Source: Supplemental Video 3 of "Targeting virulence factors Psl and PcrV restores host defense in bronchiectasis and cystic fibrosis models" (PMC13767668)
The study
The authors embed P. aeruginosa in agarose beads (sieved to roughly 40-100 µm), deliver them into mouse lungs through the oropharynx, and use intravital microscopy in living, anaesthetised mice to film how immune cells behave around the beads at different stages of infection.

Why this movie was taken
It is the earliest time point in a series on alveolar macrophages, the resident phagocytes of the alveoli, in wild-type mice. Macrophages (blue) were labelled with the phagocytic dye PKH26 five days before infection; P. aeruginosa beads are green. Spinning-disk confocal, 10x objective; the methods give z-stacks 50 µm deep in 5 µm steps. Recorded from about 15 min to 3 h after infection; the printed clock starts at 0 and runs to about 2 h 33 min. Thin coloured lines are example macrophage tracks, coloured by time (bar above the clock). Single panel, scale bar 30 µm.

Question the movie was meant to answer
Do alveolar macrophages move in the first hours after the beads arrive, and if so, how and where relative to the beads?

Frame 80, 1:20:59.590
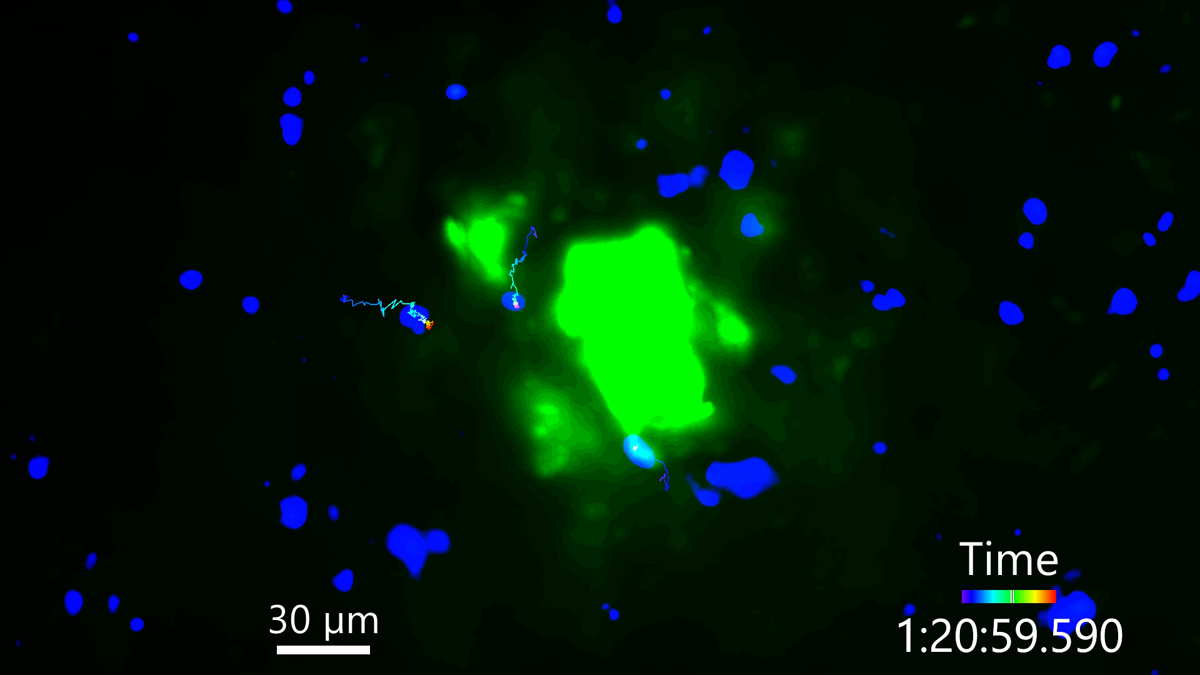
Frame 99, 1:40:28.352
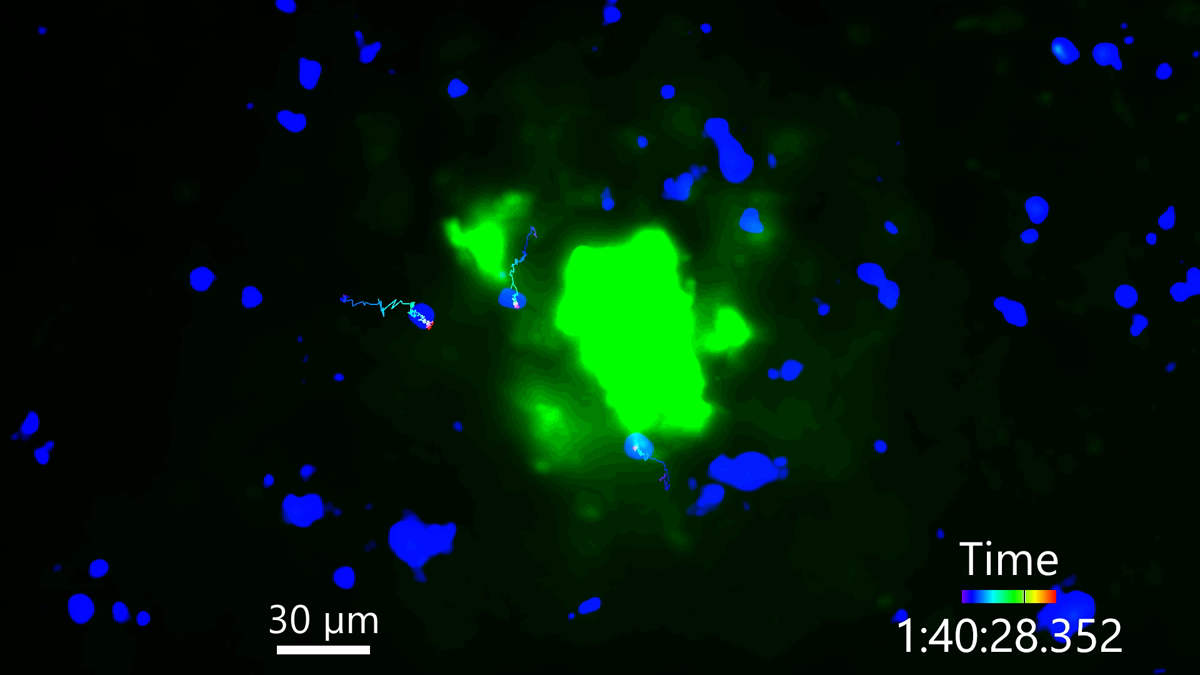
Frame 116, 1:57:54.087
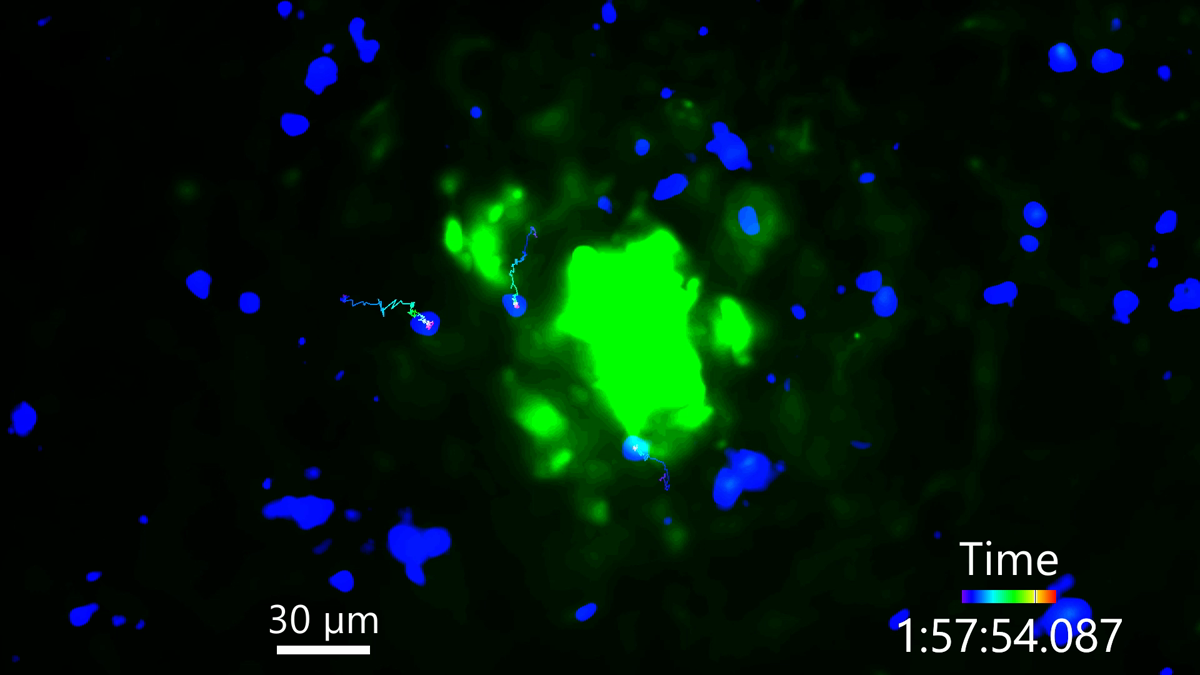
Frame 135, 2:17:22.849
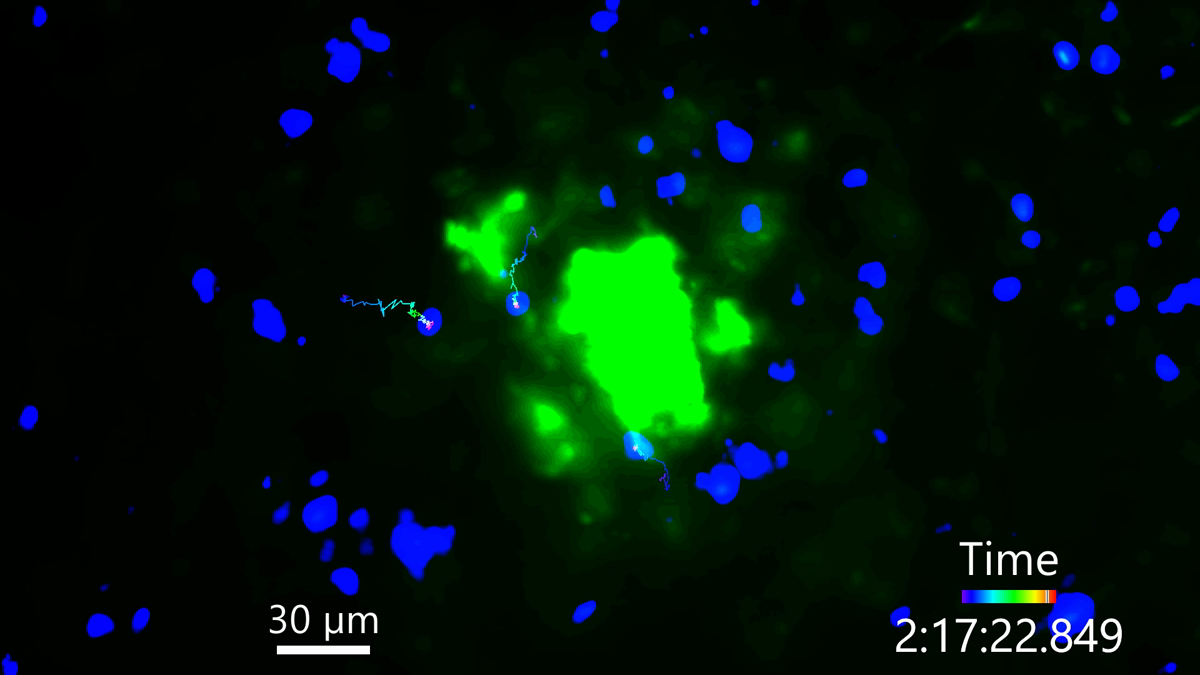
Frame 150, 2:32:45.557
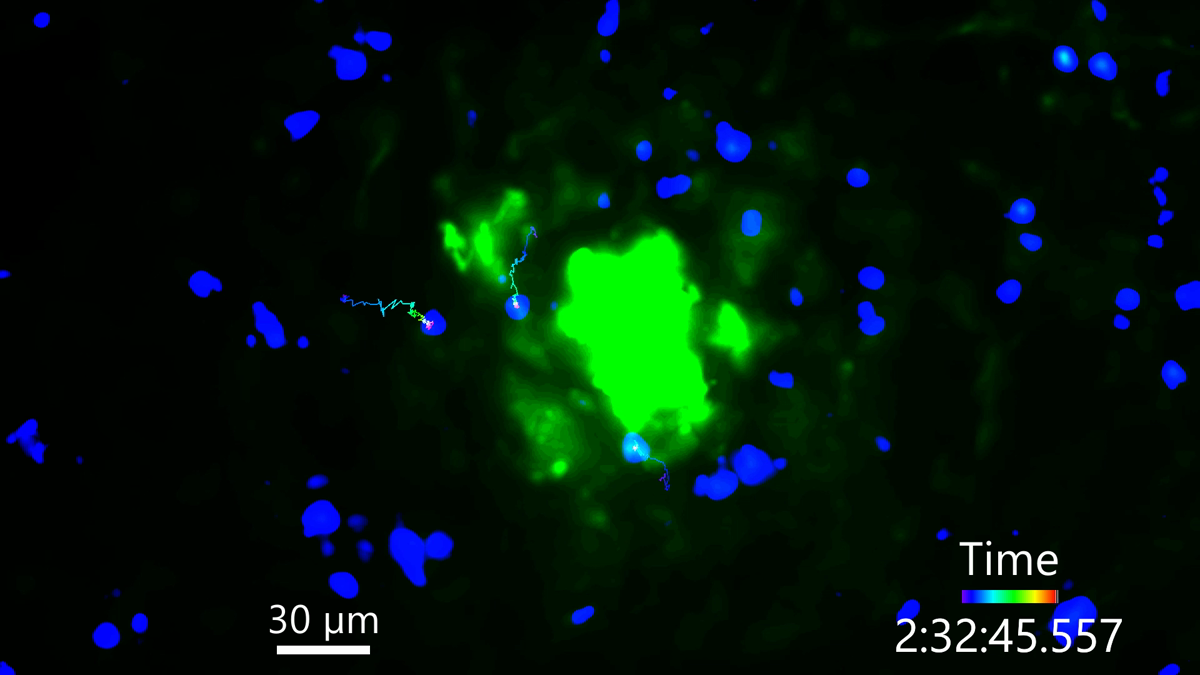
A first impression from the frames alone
The bead edge becomes tapered and hollowed next to the one macrophage that stays on it. At the start this end of the bead is broad and blunt. From about frame 77 it narrows to a point at the anchored macrophage. From about frame 98, and clearly from frame 111, a dim, mottled bay lies beside that cell. The bay softens when the image blurs but can still be made out in most sampled frames up to 150. The notes attributed it to depth because similar sharpening came and went. Its lasting position beside the only attached cell leaves room for other causes: local removal or killing of bacteria, loss of fluorescence, agarose deformation, bacteria leaving the bead, or an unlabelled cell displacing signal. Refocusing just after frame 61 changes the outline, so only frames 62-150 can be compared fairly.

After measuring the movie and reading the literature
Dim notch beside a macrophage: probably display-limited fading
A dim notch really does deepen in one bacteria-filled bead beside its one attached macrophage, but the bead fades around its edge and other stretches with no labelled cell fade as much or more, so uneven fading of an over-bright image is the likelier cause, although a small local effect of the cell cannot be excluded.

Soon after a clump of Pseudomonas lodges in the mouse lung, one labelled alveolar macrophage crawls up to it and stays. The first reader saw the bead taper at that cell and a dim bay open beside it, and asked whether bacteria were being lost there.

What cannot be tested comes first. The green display is clipped at full brightness and the raw z-stack is not available, so bacterial signal cannot be summed through depth. This is one bead and one cell.

The bay is real and its timing was described well. The bead's end is indented relative to both flanks in 2 of 14 frames at 62-75, 13 of 13 at 98-110 and 38 of 40 at 111-150. The taper is older: it is present at frames 62-77, just after refocusing.

Did the notch exist before the cell? Only hints. Some unsaturated pixels appear at this spot in 11 of 11 frames 16-26, before the cell settles at about frames 28-30, and frame 19 shows a bay by eye. But a stricter indentation test finds it in 0 of 26 pre-contact frames, and the early and late patterns match poorly (r = 0.37). In frames 37-61 a shallow version shows in 12 of 25. A weak zone may have been there; the lasting notch is not shown to predate the cell.

Is the loss greatest beside the cell? The evidence is split. The bay's sector ranks first or second of 18 for area loss in 7 of 9 settings, which favours a local event. The cell's own sector ranks only 5th to 13th, and cell-free upper sectors come close or exceed the bay in several settings. Pixels of equal starting brightness keep 72% in the bay, and 8 of 16 cell-free bins fade as much or more. Bay and the rest of the edge fade together (r = 0.88; 0.68 detrended), yet a residual time trend remains and one neighbouring mass brightens.

The likeliest account, about 60%, is that an uneven bead, such as those in the authors' Fig. S3, shows a weak zone once clipped brightness falls. Slow depth change is next, about 20%. Local action by the macrophage is about 10%; other causes share the rest.

Three other movies gave no link between labelled cells and edge loss (Spearman -0.10, -0.28, 0.11), a weak null. The paper describes macrophages touching beads, and beads mostly intact to day 3; the passages read mention no notch. Its Fig. 4 could not be opened. The nearest other paper opened, PMC7568703, concerns neutrophils and small aggregates.

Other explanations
1. Slow depth change or tilt as the main cause: about 20%. For: fading is strongest on the upper side, the right lump brightens, and the outline changed at the frame-61/62 refocus. Against: weak link to global sharpness. Sharpness is a poor test for a thick projected bead, so this stays open.
2. Local removal, killing or dimming of bacteria by the anchored macrophage: about 10%. For: bay adjacent to the cell, formed while the cell stays, top-ranked sector in most settings. Against: the cell's own sector ranks only 5th-13th; cell-free sectors come close; fade ratio is not unusual; nothing similar in the other movies (weak null). Green over the cell is not evidence of uptake: a green spot lay at the anchor point before it came (frames 14-20).
3. Bacteria leaving the bead, agarose deformation, or an unlabelled cell such as a neutrophil: about 10% together. For: mottled green lies in the bay, and neutrophils reach beads in S8. Against: no moving dark cell shape was seen; there is no neutrophil label here, so untested.
4. Lateral drift: rejected. Green shift is 0.2 px over the field and 3.1 px around the bead; after correcting it the bay sector still ranks 1st-2nd.

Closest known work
PMC13767668 (opened, source): same beads and macrophages; reports contact, not local bead loss. PMC7568703 (opened): human neutrophils in vitro consistently engulf only aggregates of about 5 um or less; same bacterium, different phagocyte, no edge-notch claim. PMC8435793 and PMC6990489 (not opened; search openings only): S. aureus biofilm in mouse ear, different organism and site. PMC13382339 (not opened): agarose-gelatine beads in vitro. Five searches found no notch made by one alveolar macrophage. What would be left as new, a cell-made notch, is not established here.

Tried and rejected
My first reading, that the notch predates the macrophage, was narrowed: an indentation test gave 0 of 26 pre-contact frames and a contrast test 1 of 11; the fixed-box count partly measured the retreating bead edge. The indentation test itself is biased against early frames, because the rounder bead puts the right flank high. My claim that the bay sector is not exceptional was also narrowed after ranking all 18 sectors. Ray-based edge radius at threshold 128 is unreliable at 330-360 deg, where rays cross a neighbouring mass. Fixed edge boxes fall mostly together. Occupancy correlation in the main movie has one occupied sector, so no power. Blue-channel registration gave -8 px at the upper left, probably cell motion. Opening Fig. 4 failed.

